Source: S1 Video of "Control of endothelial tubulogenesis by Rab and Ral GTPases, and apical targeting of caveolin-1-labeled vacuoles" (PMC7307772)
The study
The authors grow human umbilical vein endothelial cells as single cells suspended in 3D collagen type I gels, where they can form lumens and tubes, and test what regulators of membrane trafficking (Rab and Ral GTPases, caveolin-1) do in this process, using siRNA, inhibitors and fluorescent fusion proteins.

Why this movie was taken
To follow two tagged proteins together in living cells. Cells carry adenoviruses for sfGFP-caveolin-1 (green) and mCherry-Rab11A (red); no siRNA or inhibitor is mentioned. Expression can differ from cell to cell. Single panel, colours merged. Large arrows mark areas to watch; small arrows mark what the authors call the developing apical (lumen-facing) membrane surface. The caption says cells were seeded in collagen for 24 hr, but not clearly whether the movie covers those 24 hr. Playback is 8 frames/s; the frame interval is not given and no clock or scale bar is visible in the frames supplied. The microscope used for the videos is not clearly stated.

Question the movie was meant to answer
Where in the cells are caveolin-1 and Rab11A found over time in the 3D gel, and do their distributions coincide or differ?

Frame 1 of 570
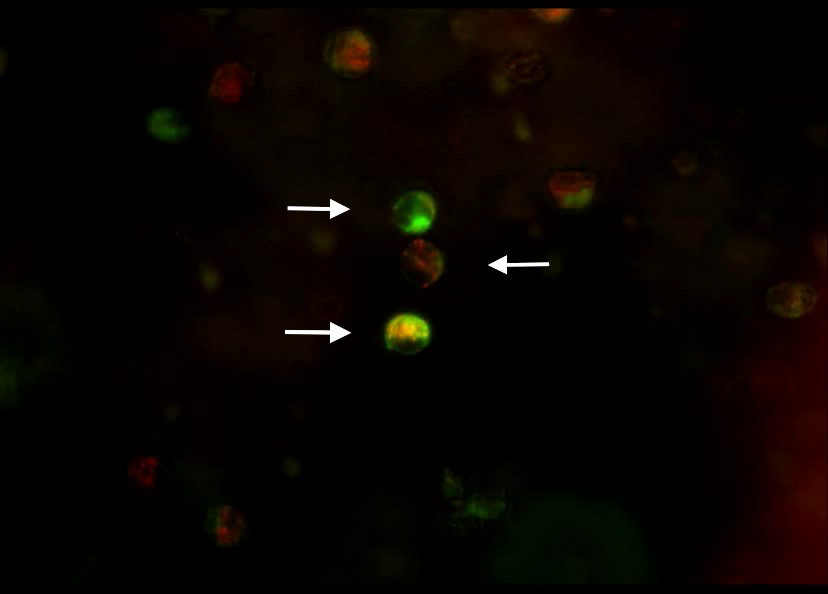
These endothelial cells are still at the starting point of tube building: round, separate or just touching in collagen, with no visible protrusions or clear lumen. From other work, such cells grip collagen through integrins, use Cdc42/Rac1 signalling and MT1-MMP to carve space, and take up fluid into vacuoles that are trafficked and fused to make an apical, lumen-facing membrane. Caveolin-1 shapes and scaffolds caveolae and marks related carriers; Rab11A marks recycling endosomes, which deliver membrane and cargo to apical surfaces in many epithelia. The movie asks whether the two converge on the same forming surface.

Expression is mosaic, so co-distribution can be judged only in cells carrying both fusions. Of the three arrowed cells, the upper shows mainly caveolin-1, at its rim and in a patch toward its neighbour; the middle shows mostly weak, patchy Rab11A; the lower carries both, overlapping in the half facing the middle cell, with caveolin-1 extending around the edge. That asymmetry may be only a perinuclear endosome cluster beside an unlabelled nucleus, and rounded, thick cells blur overlap, so it is not yet evidence of apical polarity. No developing apical membrane is marked here.

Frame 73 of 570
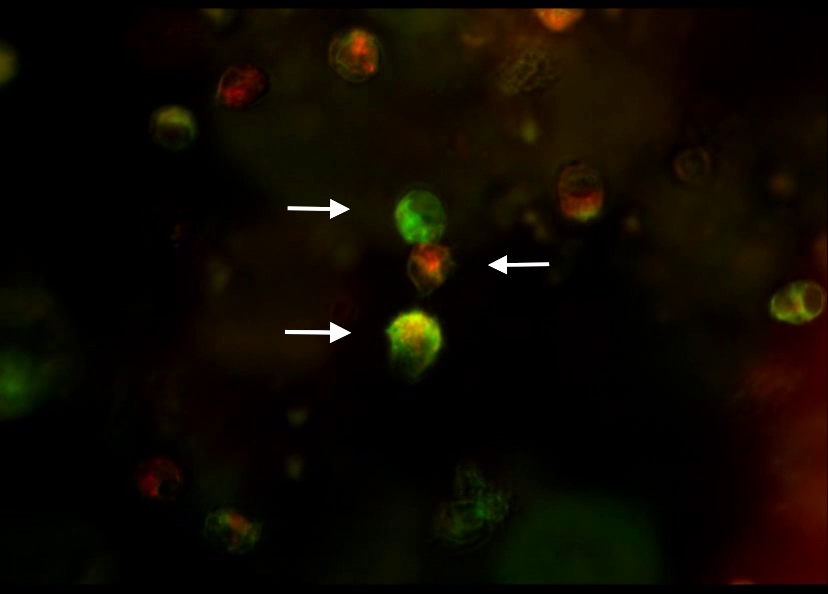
The endosomes of these cells are consolidating while the cells begin to push out into the collagen. In the middle cell, scattered Rab11A gathers step by step into one bright cluster on the side toward the upper cell, as the cell turns angular. Recycling endosomes probably travel along microtubules to the centrosome there, though reporter build-up could add brightness. The gathering leaves a clear space on the opposite side, outlined by a faint rim, either an early vacuole or the nucleus; beyond it the cell narrows to a tip, with faint fine projections crossing the gap to the lower cell.

The lower cell swells and tapers away from its neighbours. Its overlap zone stays on the neighbour-facing side while caveolin-1 extends along the edges; this persistence makes a chance view less likely but still fits a perinuclear cluster.

In the upper cell, caveolin-1 keeps rearranging around dark, rounded areas that change between frames, suggesting vacuoles, although cell rotation is possible. At the far right, one cell shows a rounded clear space rimmed by signal, either vacuole or nucleus. No shared lumen is evident yet.

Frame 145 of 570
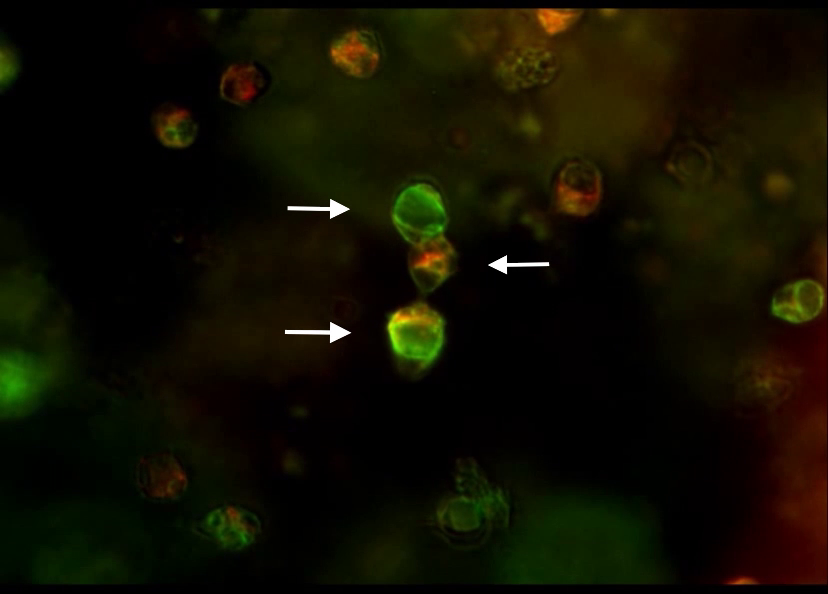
The upper and lower cells are probably enlarging fluid-filled vacuoles, the likely precursors of a lumen. In the upper cell, caveolin-1 resolves from a patchy distribution into a continuous rim around one large clear space that takes up most of the cell, with smaller compartments left beside the middle cell. Vacuole fusion would explain this, though no single fusion is visible. A nucleus or sharper focus could also contribute, but the space's growth from changing smaller areas favours vacuoles.

The lower cell separates the two markers: Rab11A narrows from a broad overlap zone into a cap facing the middle cell, while caveolin-1 outlines a rounded compartment below it. They still overlap in the cap, but caveolin-1 extends much further around the space. Rab11A endosomes may be displaced by the compartment or positioned to supply its membrane.

The middle cell keeps its Rab11A cluster toward the upper cell and the clear space on the opposite side, now sharply bounded, and adds small rimmed compartments along one flank that look like vacuoles. It also reaches a thin tip toward the lower cell, nearly bridging the gap.

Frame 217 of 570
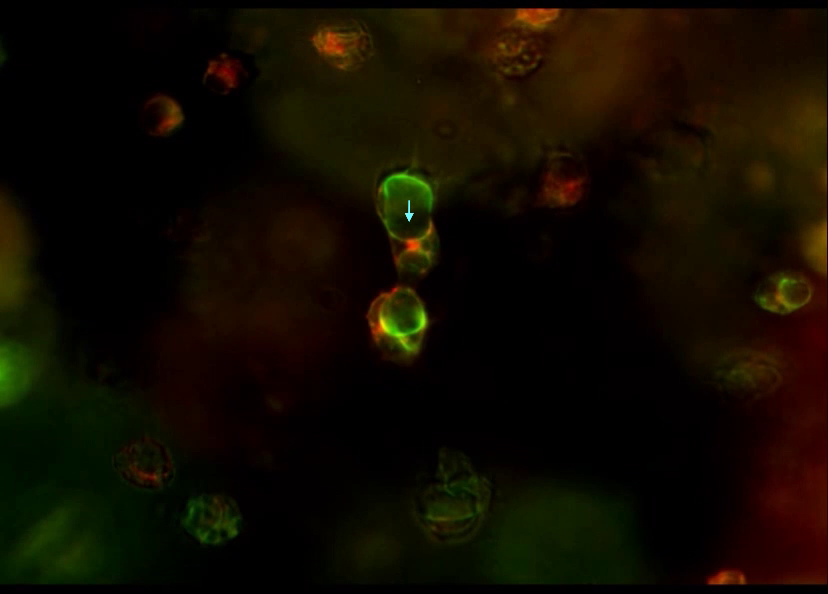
The upper cell is extending its fluid-filled space into the junction with the middle cell, and the two now form one continuous column. The space first stretches into a neck, then becomes a smooth, wide capsule, which makes a nucleus unlikely and fits an enlarging vacuole or early lumen. The small arrow now marks its edge as developing apical membrane. Caveolin-1 lines this edge, strongest at the far end for much of the interval, while the middle cell's Rab11A tightens into a focus just outside the near end. Rab11A endosomes may deliver membrane there, or may simply be squeezed between this space and the middle cell's own compartments. Whether the two cells share a lumen is unresolved.

In the lower cell, the caveolin-1-lined compartment rounds up and comes to face the middle cell, while Rab11A shifts from the cap to one flank. The cell may have rotated, so Rab11A's earlier neighbour-facing position was not fixed. Across these cells, the markers abut more than they coincide.

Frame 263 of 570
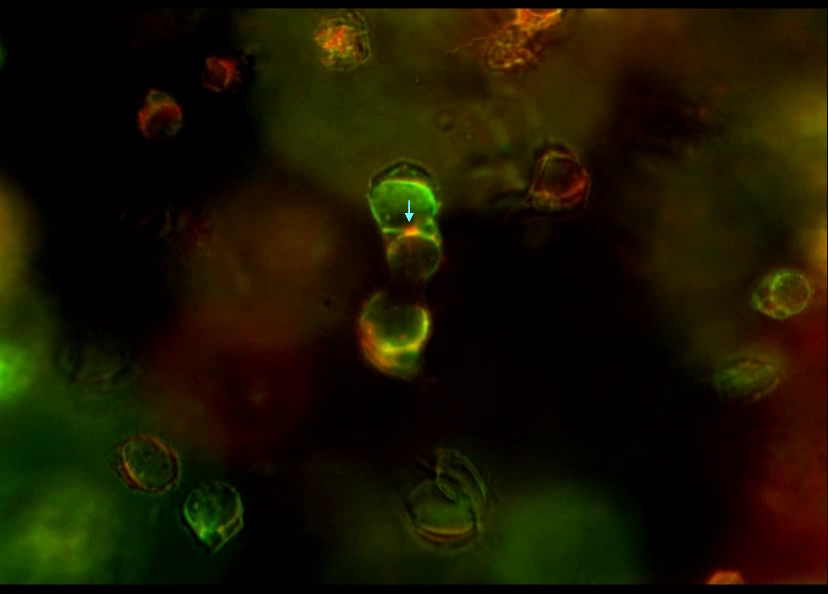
The middle cell now apparently fuses its own compartments into one space, leaving its Rab11A focus pinched between this space and the upper cell's. Early in the interval, overlapping small outlines give way within two or three frames to a single sphere with a faint caveolin-1 and Rab11A rim, which then enlarges; so abrupt a change suggests vacuole fusion followed by filling, although overlap in depth is possible. The focus stays at the marked developing apical edge but shrinks and flattens. Rab11A endosomes may be supplying that membrane, or the centrosome region may simply be trapped there. A wall still separates the upper and middle spaces.

The lower cell changes its caveolin-1 ring into a cup open toward the middle cell, as the labelled wall on that side fades over about a dozen frames. The middle cell shows no clear labelled wall opposite. The two spaces may have opened to each other across the unlabelled gap, but a poorly labelled wall, rotation or a small focus change could look the same. Within the cup, caveolin-1 overlaps more with Rab11A, which qualifies the earlier abutting pattern.

The upper cell's space becomes shorter and wider. Its strong caveolin-1 band withdraws from the far end, opening an unlabelled cap, perhaps cytoplasm, nucleus or another compartment, as the thin protrusion there fades. Several neighbours also develop clearer spaces, suggesting that vacuole growth is widespread.

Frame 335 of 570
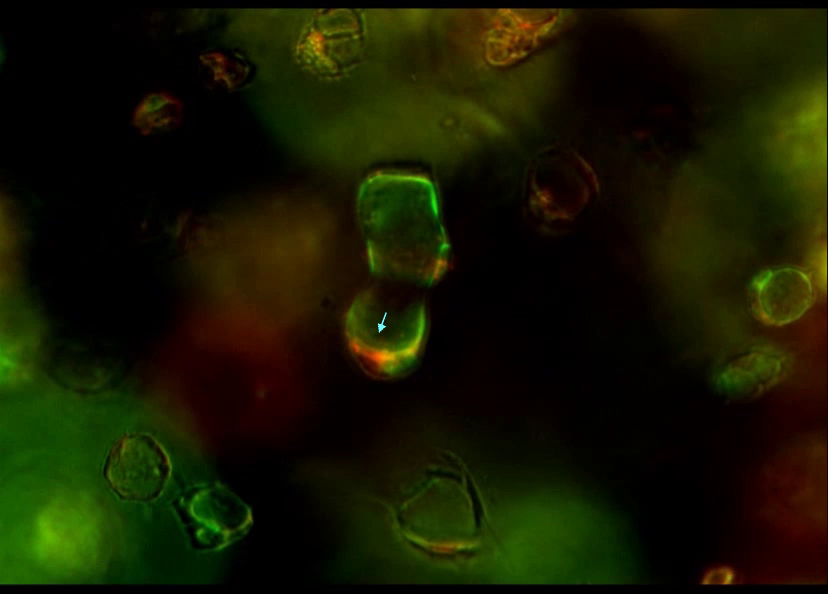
The upper and middle cells appear to have joined their fluid spaces into one shared lumen. The upper space first expands against the middle cell's sphere, and the two walls press into one bowed partition. Its sharp line then breaks up between one frame and the next and does not return; only a diffuse band is left, which fades while the outer walls run on as one smooth, wider tube. Fusion of the facing apical membranes, or rupture of the partition, would explain this. The neighbouring outlines stay sharp, so a focus shift across the whole field is unlikely, though the partition itself could have tilted out of view.

The Rab11A focus breaks up as the wall goes: spots spread across the lower part of the space, then gather at one sidewall, while caveolin-1 lines much more of the boundary. Its endosomes were probably held by the partition and moved aside with the displaced cytoplasm.

In the lower cell, now marked for developing apical membrane, Rab11A concentrates below the floor of the caveolin-1-lined cup, overlapping it only partly. This fits subapical endosomes supplying that surface, but crowding of cytoplasm there could look the same. An unlabelled gap lies between this cup and the merged lumen; no labelled wall crosses it, so whether the two are separate or already connected is unresolved.

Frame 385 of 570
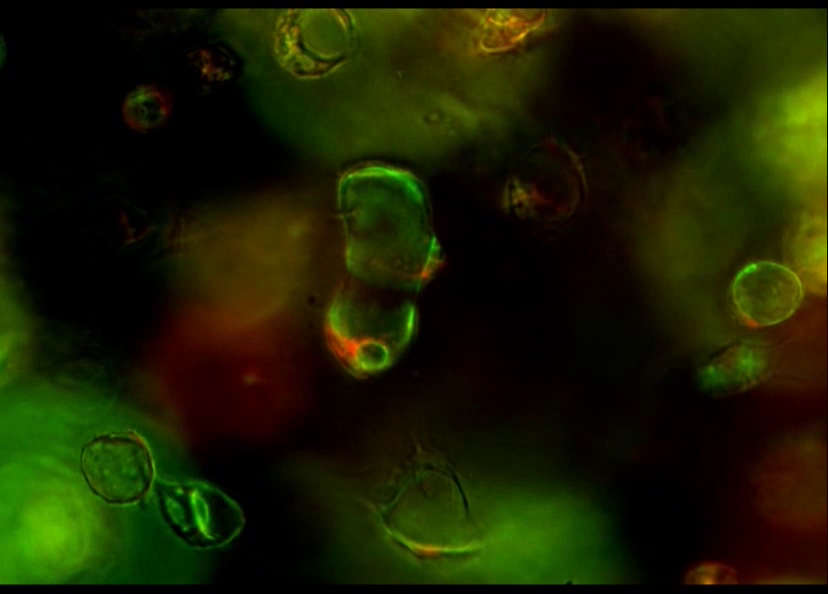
The lower cell now shows a distinct vacuole beside its main space. A poorly defined, caveolin-1-rich area already lay beneath the cup floor; late in the interval it resolves within about five frames into a compartment with a sharp caveolin-1 ring and a dark centre, as the bright floor band above it is lost. Rab11A lies mainly beside and above it rather than around it. Caveolin-1 therefore probably marks the vacuole's membrane, while recycling endosomes cluster next to it, either supplying membrane or pushed aside. Swelling or fusion of smaller vacuoles could produce so quick a change, but neighbouring cells hardly change, so the lower cell may simply have turned or an existing vacuole come into focus. It has not visibly joined the larger space.

The upper and middle cells' merged space stays undivided, which supports the earlier fusion reading. Rab11A remains mainly at one sidewall near a bulge, while caveolin-1 lines much of the rounded far end. The gap to the lower space narrows as the cells draw together; it stays unlabelled, with no labelled wall across it.

At the top, a neighbour's subdivided interior becomes one large round space beside a crescent of small vesicles, fitting vacuole coalescence.

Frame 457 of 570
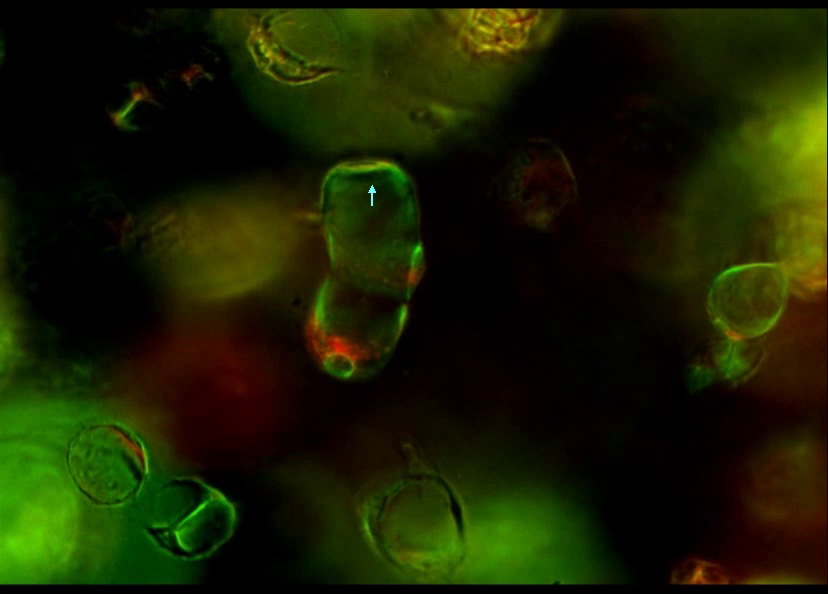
The lower cell now arranges its membranes in layers: main lumen, then Rab11A endosomes, then the small caveolin-1-ringed vacuole. Rab11A spreads from the flank across the cup floor, while the vacuole shifts outward and shrinks slightly instead of joining the larger space. Subapical endosomes may be supplying the lumen floor, though cytoplasmic crowding or slight rotation could also explain this. Persistence of the ring makes a passing focus effect less likely.

The upper end of the merged lumen flattens from a rounded, briefly peaked cap. Caveolin-1 stays along the newly marked apical edge, with some mixed signal just outside it, so limited Rab11A overlap there is possible. The Rab11A-containing side bulge sinks toward the wall, perhaps as lumen pressure spreads the cytoplasm. The outer walls of the merged lumen and the lower cup now nearly meet, but the unlabelled zone between their interiors remains, so continuity is still unresolved.

Among neighbours, the round cell at the far right becomes pear-shaped and larger. One small cell near the upper left turns angular, its label drawn into a caveolin-1-rich bar beside a dark space that was already present; an enlarging vacuole thinning the cytoplasm would explain this, although retraction is possible. At the lower left, a round cell gains a crescent of Rab11A on one flank of its large space.

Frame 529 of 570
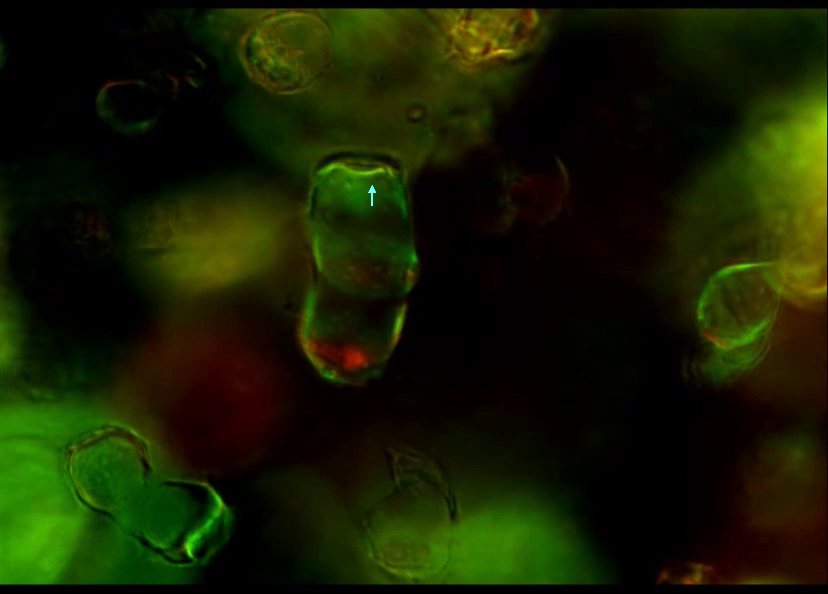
Two neighbours at the lower left now appear to join their fluid spaces, resembling the earlier merger. They stay separate for most of the interval; then the round cell's wall facing its neighbour opens within a few frames, and a smooth outline runs around both through a narrow neck. Apical membrane fusion is likely, but a faint curved outline remains inside the second cell beside the neck, so overlap in depth or a residual wall is possible. The round cell's Rab11A crescent, on a flank rather than at the contact, thins and fades before the wall opens, so it gives no sign of delivery to the joining site. A caveolin-1 band stays at the far end of the second cell, walling off a further compartment.

In the lower arrowed cell, the small caveolin-1-ringed vacuole flattens, shrinks and disappears as Rab11A compacts beneath the lumen floor. It may have fused with the lumen or plasma membrane, or left focus. In the merged lumen, caveolin-1 still lines the marked apical edge, which buckles inward from the outer rim, while faint Rab11A spots lie near the opposite end.

The upper-left cell keeps enlarging its space behind a thin rim, with caveolin-1 spread along one side and Rab11A at another. This supports vacuole growth, rather than collapse, as the cause of its angular form.

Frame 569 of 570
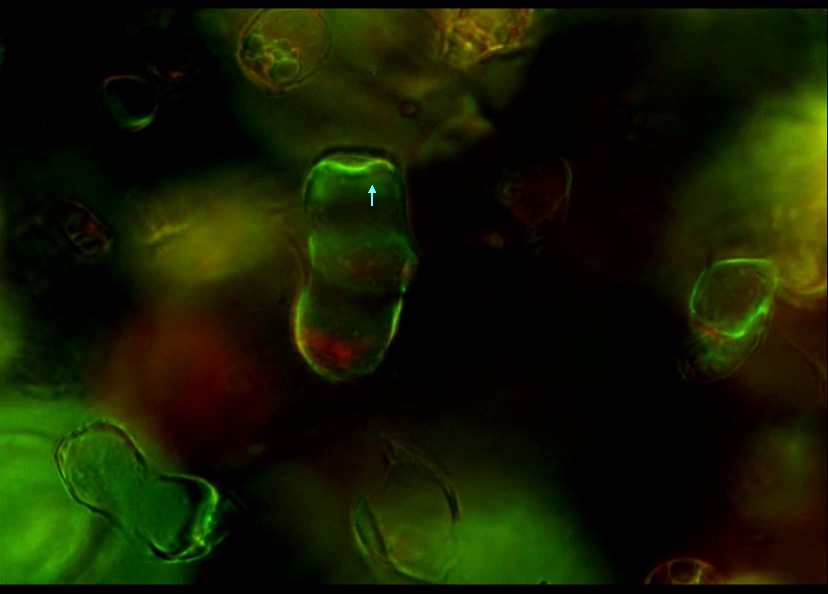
The main structure is holding its form rather than remodelling. The merged upper lumen and the lower cell's space share a nearly continuous outer outline, and the zone between them stays weakly labelled without a distinct wall across it; a continuous three-cell tube is possible but not shown. Caveolin-1 becomes a sharper, more continuous line along the marked apical edge, which stays buckled inward. Carriers may be adding membrane there, though the edge could simply be better focused. In the lower cell, Rab11A stays beneath the lumen floor but becomes dimmer and more spread toward one flank, while caveolin-1 outlines the walls. The small ringed vacuole does not return, making a brief focus loss less likely.

The lower-left pair keeps its joined outline, supporting fusion, although a faint curved line persists inside one cell. The far-right cell keeps a large, angular caveolin-1-rimmed space, with Rab11A near the base, and the top neighbour shows a clearer cluster of small caveolin-1-rimmed vesicles beside its large space.

Overall, caveolin-1 mostly lines vacuoles and lumens, whereas Rab11A forms local, often adjacent clusters with partial overlap. Whether either protein drives lumen formation cannot be judged from localisation alone.

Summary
These endothelial cells build lumens in collagen by enlarging fluid-filled compartments and apparently joining them within cells and across cell contacts. In other work, integrin signalling, Cdc42/Rac1, MT1-MMP and vesicle traffic drive this process, with vacuoles fusing in a polarized, perinuclear region [PMC4728208]. Only frame numbers can be given as times.

The three arrowed cells begin compact and round (frame 1). By frame 145, caveolin-1 rims a large space in the upper cell, and Rab11A is clustered in the middle one. The upper space presses toward the middle cell (217). The middle cell's own compartments abruptly become one sphere (222–224), and the lower cell's caveolin-1 ring opens into a cup facing it (about 225–237). The sharp partition between the upper and middle spaces breaks up between frames 293 and 294, probably by fusion of facing membranes; Rab11A then scatters toward a sidewall. In the lower cell, Rab11A gathers beneath the lumen floor, and a small caveolin-1-ringed vacuole becomes distinct at 376–381 and is gone by 529. A lower-left pair apparently merges at about 506–508. By 569 the main structure resembles a tube. No labelled wall crosses the zone between its upper and lower spaces, but continuity there is not shown.

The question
The movie answers this partly. Caveolin-1 lies mainly along vacuole and lumen boundaries, including marked apical membrane (335, 457, 569). Rab11A forms more local clusters: between the upper and middle compartments (217–263), at a sidewall after their apparent merger (335), and beneath the lower lumen floor (335–569). The two overlap substantially in the lower cell at frames 1 and 73 and partly from 145 to 335, but at 457 and 529 they are largely adjacent; by 569 Rab11A is too dim and spread to judge well. They therefore share regions more than a common distribution. Uneven expression, cell thickness, rotation and merged colours limit this conclusion; apical and outer membranes often cannot be separated, and localisation cannot show function.

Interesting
1. Partitions vanish within a few frames after prolonged contact (upper and middle cells, 293–294; lower-left pair, 506–508). Neighbours may connect lumens by membrane fusion or partition rupture. Confidence is moderate for the first and lower for the second, where a faint curved line persists. The lower cell may have joined too (about 225–237), but a cup can also open through rotation, focus or poor labelling. Confocal stacks with a junction marker, plus photoactivated dye in one lumen, would test continuity.

2. The Rab11A focus disperses as the upper–middle partition goes (293–335). The partition may anchor these endosomes, perhaps through the centrosome, or cytoplasm may simply carry them. The dispersal is fairly clear; its cause is uncertain. Imaging centrosomes and microtubules, with acute nocodazole treatment, would separate anchoring from displacement.

3. The caveolin-1-lined apical edge at the upper end flattens (457), then buckles inward (by 529, persisting at 569). This could reflect added membrane, local pressure loss, or a nucleus pressing from behind. The shape is clear, but confidence in any mechanism is low. A nuclear dye, a membrane-tension probe and laser puncture of the lumen would distinguish these.

